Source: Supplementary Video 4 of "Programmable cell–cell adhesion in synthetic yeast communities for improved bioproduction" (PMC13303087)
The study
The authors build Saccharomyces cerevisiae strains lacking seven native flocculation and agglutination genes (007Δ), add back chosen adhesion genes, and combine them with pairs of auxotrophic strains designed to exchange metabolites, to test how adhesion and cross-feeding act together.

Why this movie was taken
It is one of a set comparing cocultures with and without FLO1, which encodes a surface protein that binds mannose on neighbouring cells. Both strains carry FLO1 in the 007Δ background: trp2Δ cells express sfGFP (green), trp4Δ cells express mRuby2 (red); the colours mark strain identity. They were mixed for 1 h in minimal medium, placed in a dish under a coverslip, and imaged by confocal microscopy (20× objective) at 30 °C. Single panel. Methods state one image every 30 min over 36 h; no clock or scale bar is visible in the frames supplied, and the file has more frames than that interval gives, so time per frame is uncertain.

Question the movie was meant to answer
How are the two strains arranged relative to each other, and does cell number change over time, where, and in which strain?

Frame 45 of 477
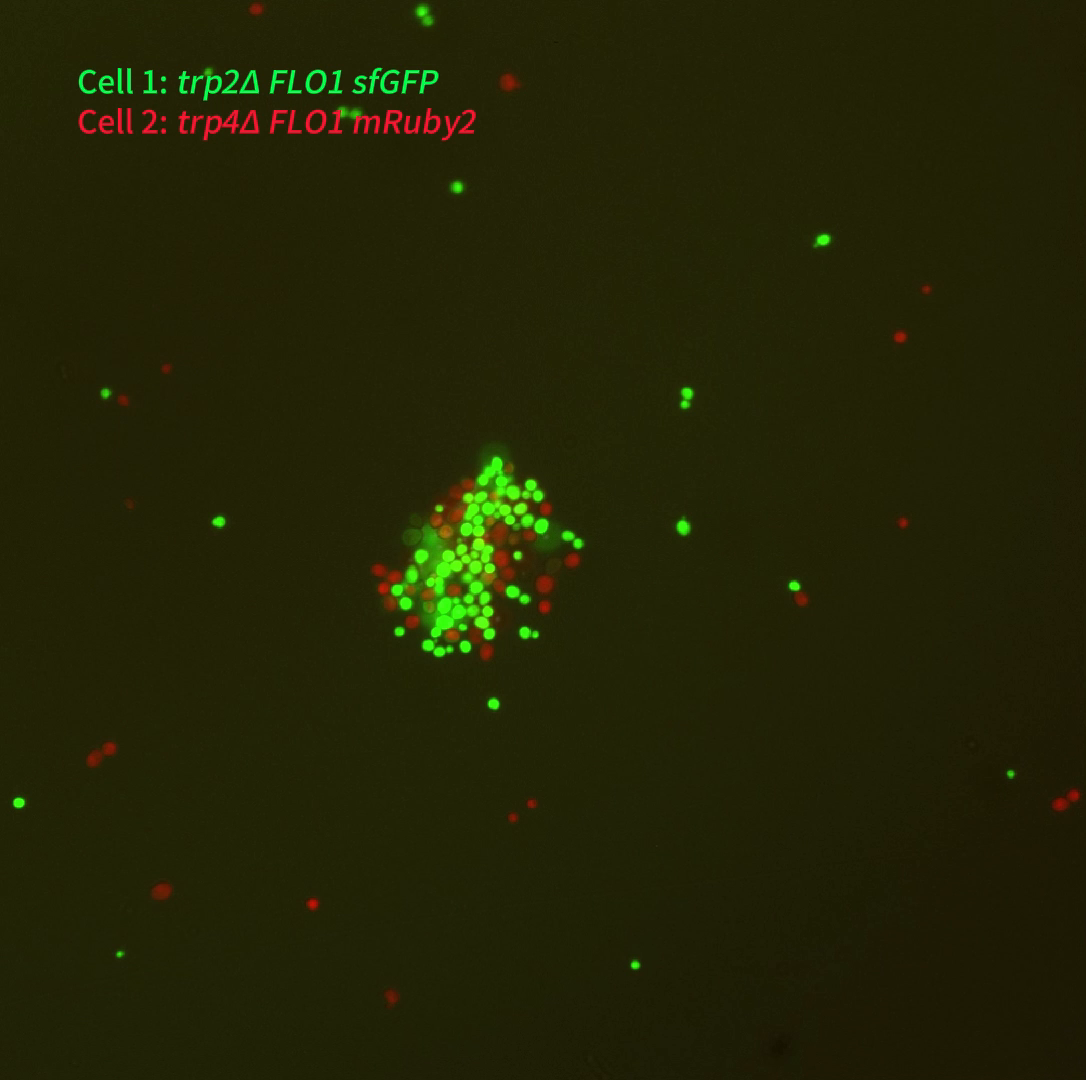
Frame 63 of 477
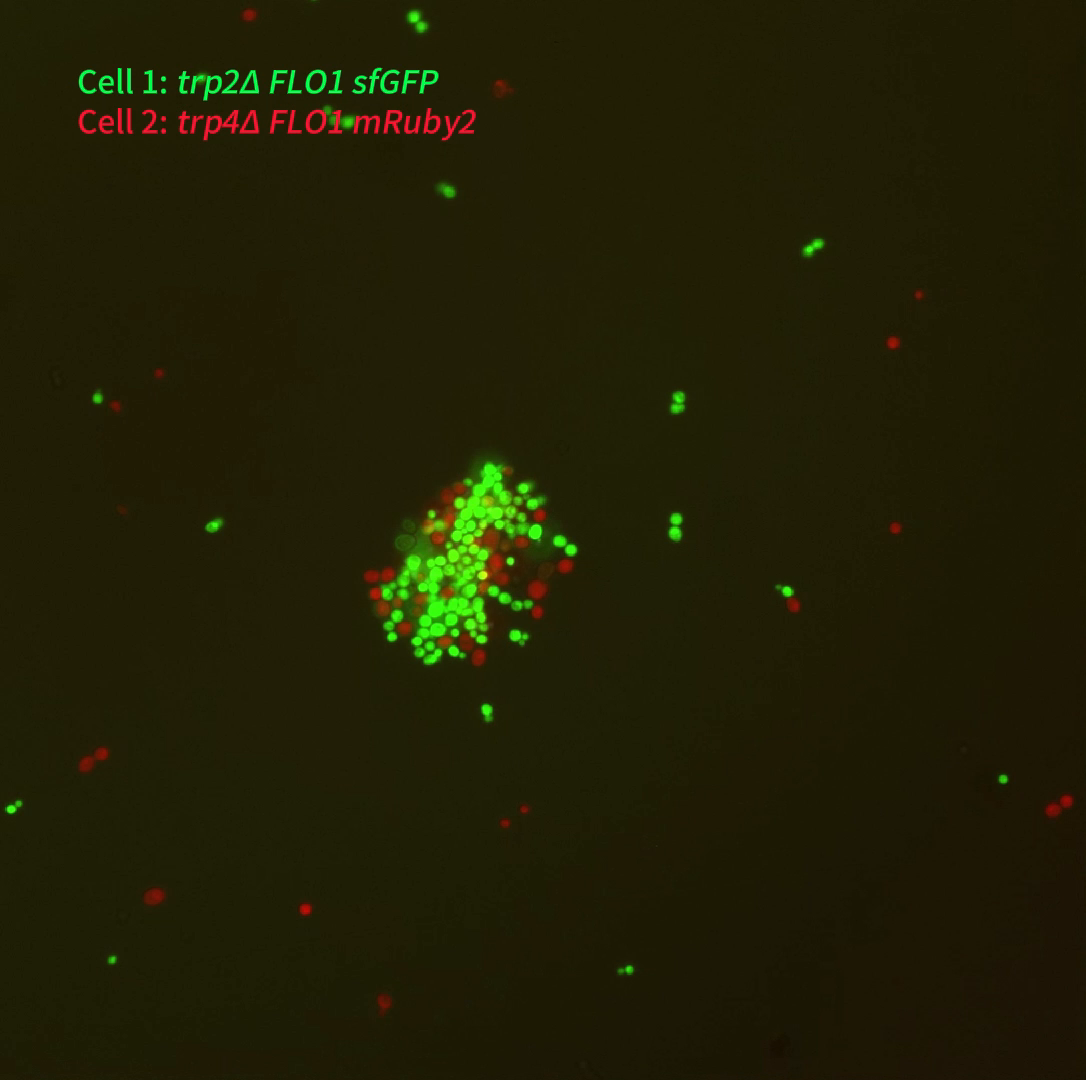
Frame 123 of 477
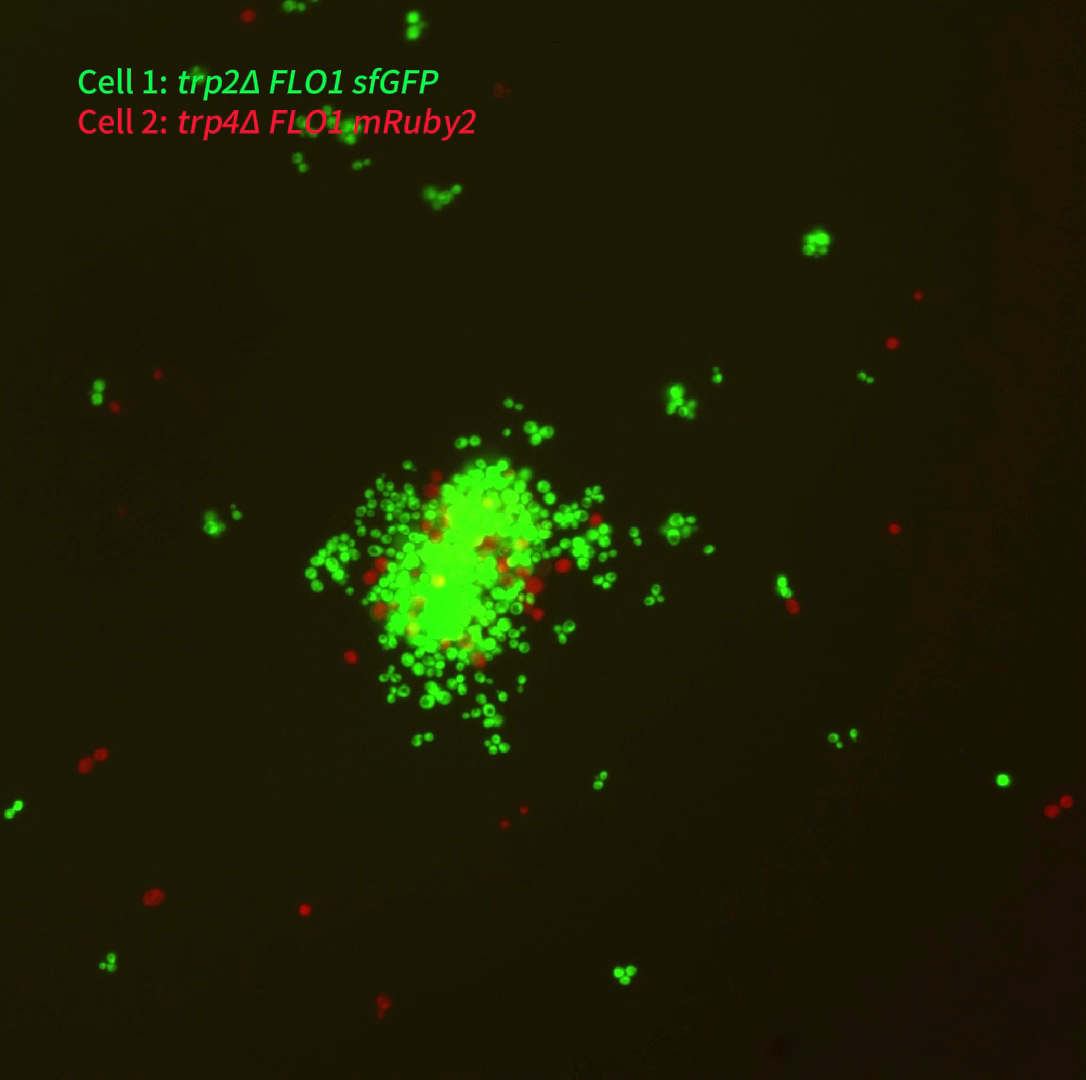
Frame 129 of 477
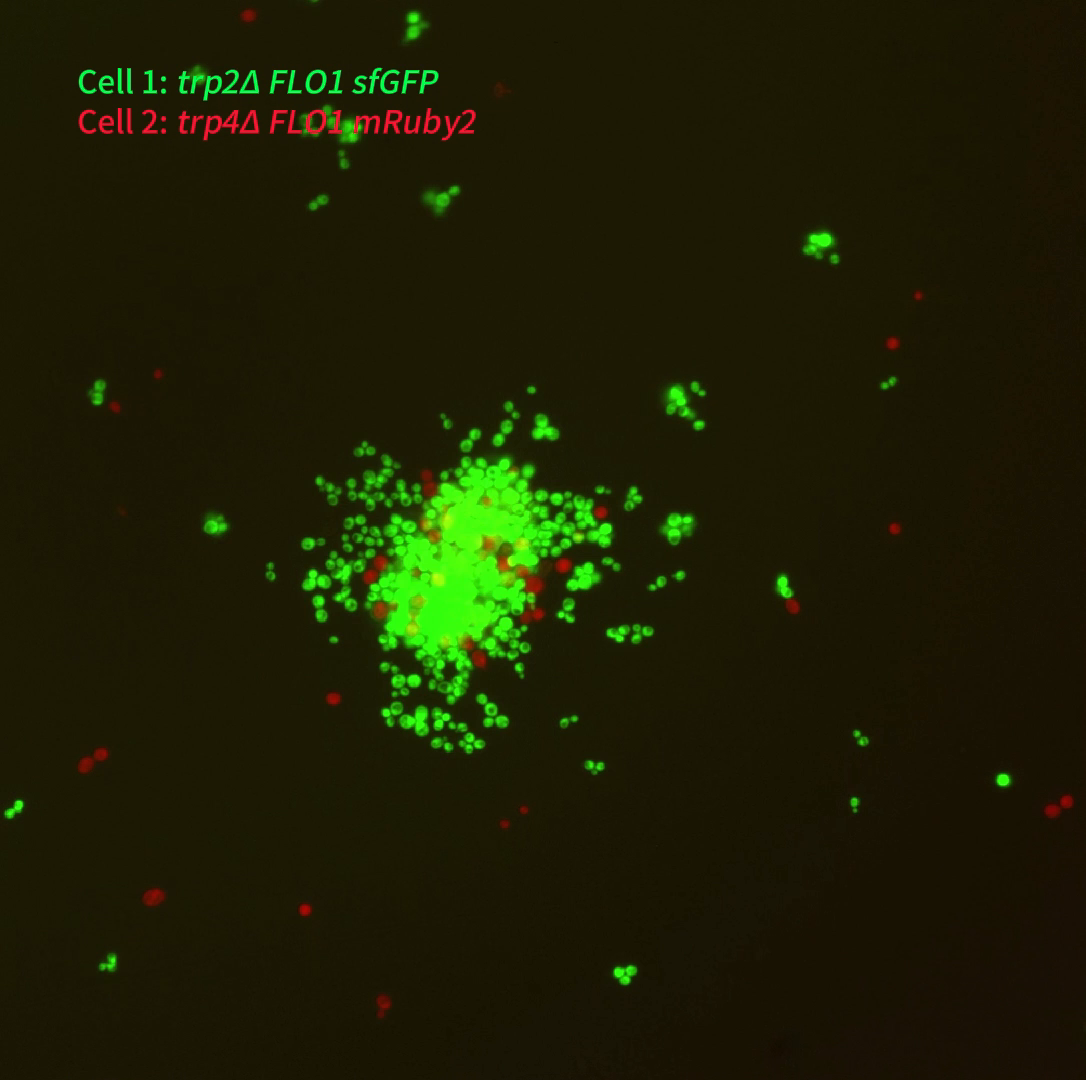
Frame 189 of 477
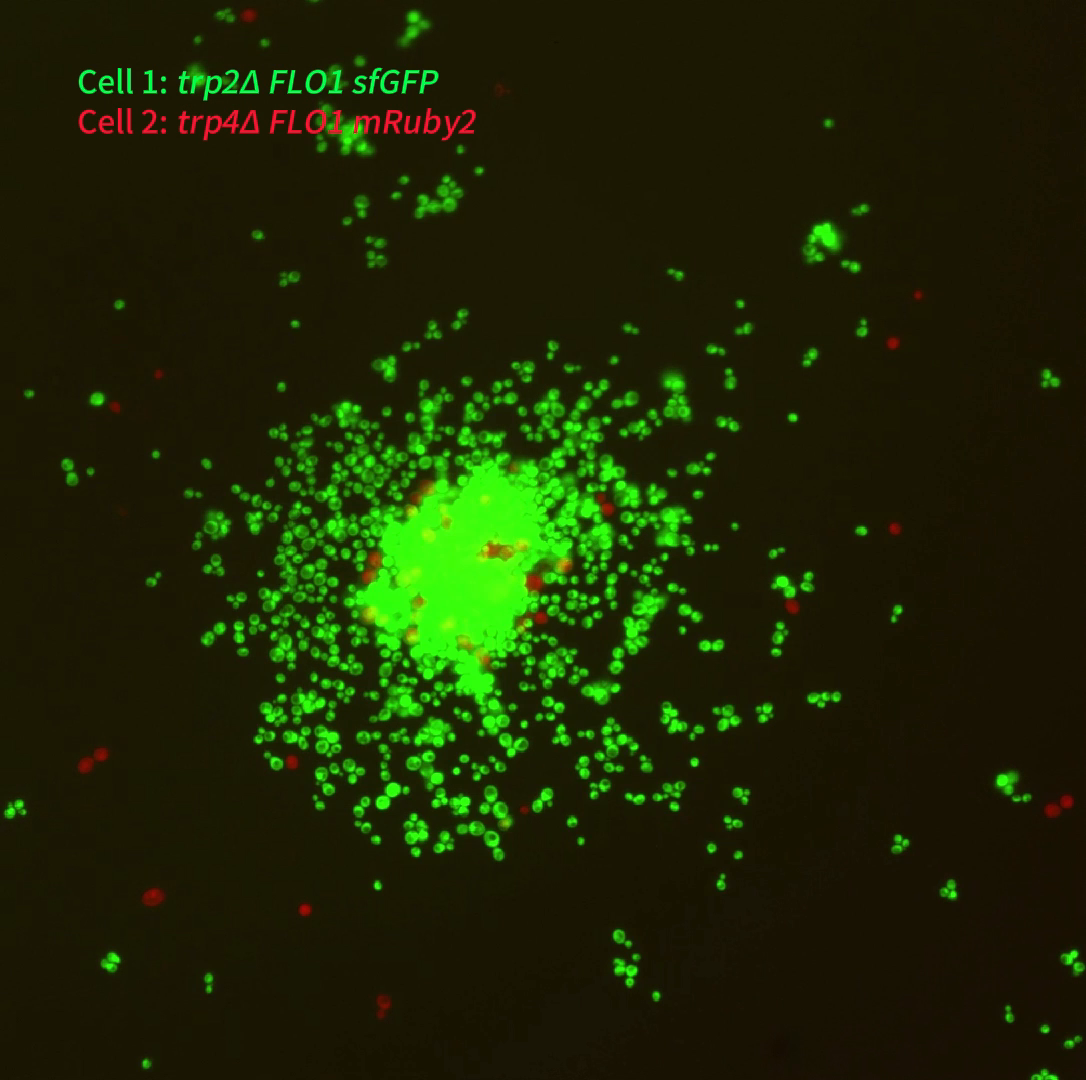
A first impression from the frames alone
Progeny of flocculating cells switch from cohesive packing to shedding. From frames 63 to 96, new trp2Δ cells fill the floc almost within its old outline. At frame 109 short strings and small cells project from several sides. By frames 123-137 separate cells and small clusters surround the floc, and by frame 189 there is a broad halo of cells with gaps between them, even where they are crowded. Every one of these cells should carry FLO1. The late start suggests that cells born in minimal medium may be less adhesive than their founders, through lower Flo1, immature walls, few bonds or too little agitation. A simpler alternative is that the floc becomes a steep mound and cells roll off it. The shedding is clear; loss of adhesion is a guess.

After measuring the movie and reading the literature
Sticky yeast clump later sheds new cells
One clump of yeast engineered to stick together first grew almost in place and then, from about five hours, released cells that scattered around it; why they were released was not tested.

Flocculation holds yeast together only through contacts between cell walls; it does not keep a daughter attached to its mother. This movie asks what happens when a FLO1 floc grows in an unstirred chamber.

The sequence described is real in this one floc. Images change every six frames, which fits the stated 30 min interval. Until about 5 h the green part of the floc grew by about 70% in area while its silhouette grew by about a third, and no new separate object appeared. Then separate cells and small groups accumulated: 6 objects at 5 h, 18 at 6.5 h, 34 at 8 h and 72 at 12 h. They lay several cell widths from the edge and changed position, while 13 of 15 isolated red founders followed to the end moved less than 14 px in 36 h. Drift and focus cannot explain this. Later the core and halo partly merged.

Why cells leave cannot be told from these files: there is no Flo1 staining, stirring test, z-stack or matching floc without FLO1. My best guess is that founders were bonded during washing and mixing, whereas newborns separate in still liquid, form few bonds, and are pushed past the rim once the floc is crowded. Published work shows shear strengthens Flo1p flocculation. Piling up and sliding is a serious rival.

Several measurements speak against a simple loss of adhesion. Contact between cells was higher than in the usable no-FLO1 movie in 2 of 3 FLO1 movies, including this one; only Video 8 matched it. Only 1 of 8 isolated colonies probably shed before 7 h, six stayed whole until then, and one stayed compact to the end. A red cell, from the strain that does not visibly divide here, also came away from the rim, so leaving is not confined to progeny. FLO1 is driven by a constitutive promoter, which makes a fall in expression a weaker guess, though it was not measured.

By eye, FLO1 cells spread in 3 of 3 other FLO1 movies, with packing before shedding in 2 of 3. The paper shows the compact floc and the halo in Fig. 3c, and the text read discusses aggregation and growth only. The nearest paper opened already names loss of non-adherent daughters as a cause of leakage from immobilised yeast. What remains is the timed sequence itself: a modest new example of an expected behaviour.

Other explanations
1. Mound geometry and crowding alone (~30%): cells pile up and slide or are pushed off. For: core becomes bright, saturated and multilayered; 6 of 8 small colonies did not shed before 7 h, though they also had fewer cells; a red founder was released too. Against: 1 of 8 colonies too small to be a mound probably shed from 5.5 h, and FLO1 should hold cells that slide. No z-stack, so not excluded.
2. Flow or convection carrying loose cells (~15% as main cause, likely helper). For: halo cells travel and later gather at lower right (supplied frames). Against: alone it does not explain an intact floc for 5 h in the same chamber. Flow was not measured.
3. Lower surface Flo1 or immature walls in newborns (~10%). For: the lag. Against: CCW12 promoter; genomic integration is drawn for the display vectors but not confirmed by me for FLO1; one FLO1 colony stays compact; a founder left. Flo1 was not measured.
4. Drift, focus or display artefact: rejected. Fixed red cells stay put, shed cells are sharp, and background is steady during onset (green 25, red 28).

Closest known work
Nearest opened: PMC6220091 (passages). It names loss of non-adherent daughter cells from new growth as one cause of yeast leaking from immobilisation matrices, and reports that FLO1 overexpression enhanced immobilisation. Same: progeny escape an adhesive mass. Differs: fungal-hypha capsules, a background statement, no imaging of flocs. Left as new: the timed sequence of packing then shedding in one FLO1 floc.
PMC4989244 (opened, passages): vortex shear raises flocculation by Flo1p and Flo11p. Differs: suspensions, no growth.
PMC10611430 (opened, passages): FLO1 flocs form by aggregation, unlike snowflake yeast whose mothers and daughters stay attached. Differs: shaken liquid, no time-lapse of shedding in the passages read.
PMC5499169, PMC12843017, PMC4552943, PMC13688867: search abstracts only, no matching time-lapse.

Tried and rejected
Drift, focus and background as causes: rejected. Cell number in the core: not measurable (saturation, overlap). Automatic tracks of red rim cells: unreliable because several merge on one cell, so the red escape rests on eye inspection of 1 cell. 'FLO1 progeny disperse like cells without FLO1': withdrawn, as 1 of 3 FLO1 movies agrees and 2 of 3 do not, with only one usable no-FLO1 movie. 'Small colonies shed just as early': withdrawn, as only 1 of 8 probably did before 7 h. A last close-up of the side colonies could not be run, and no calls remain for more tests.

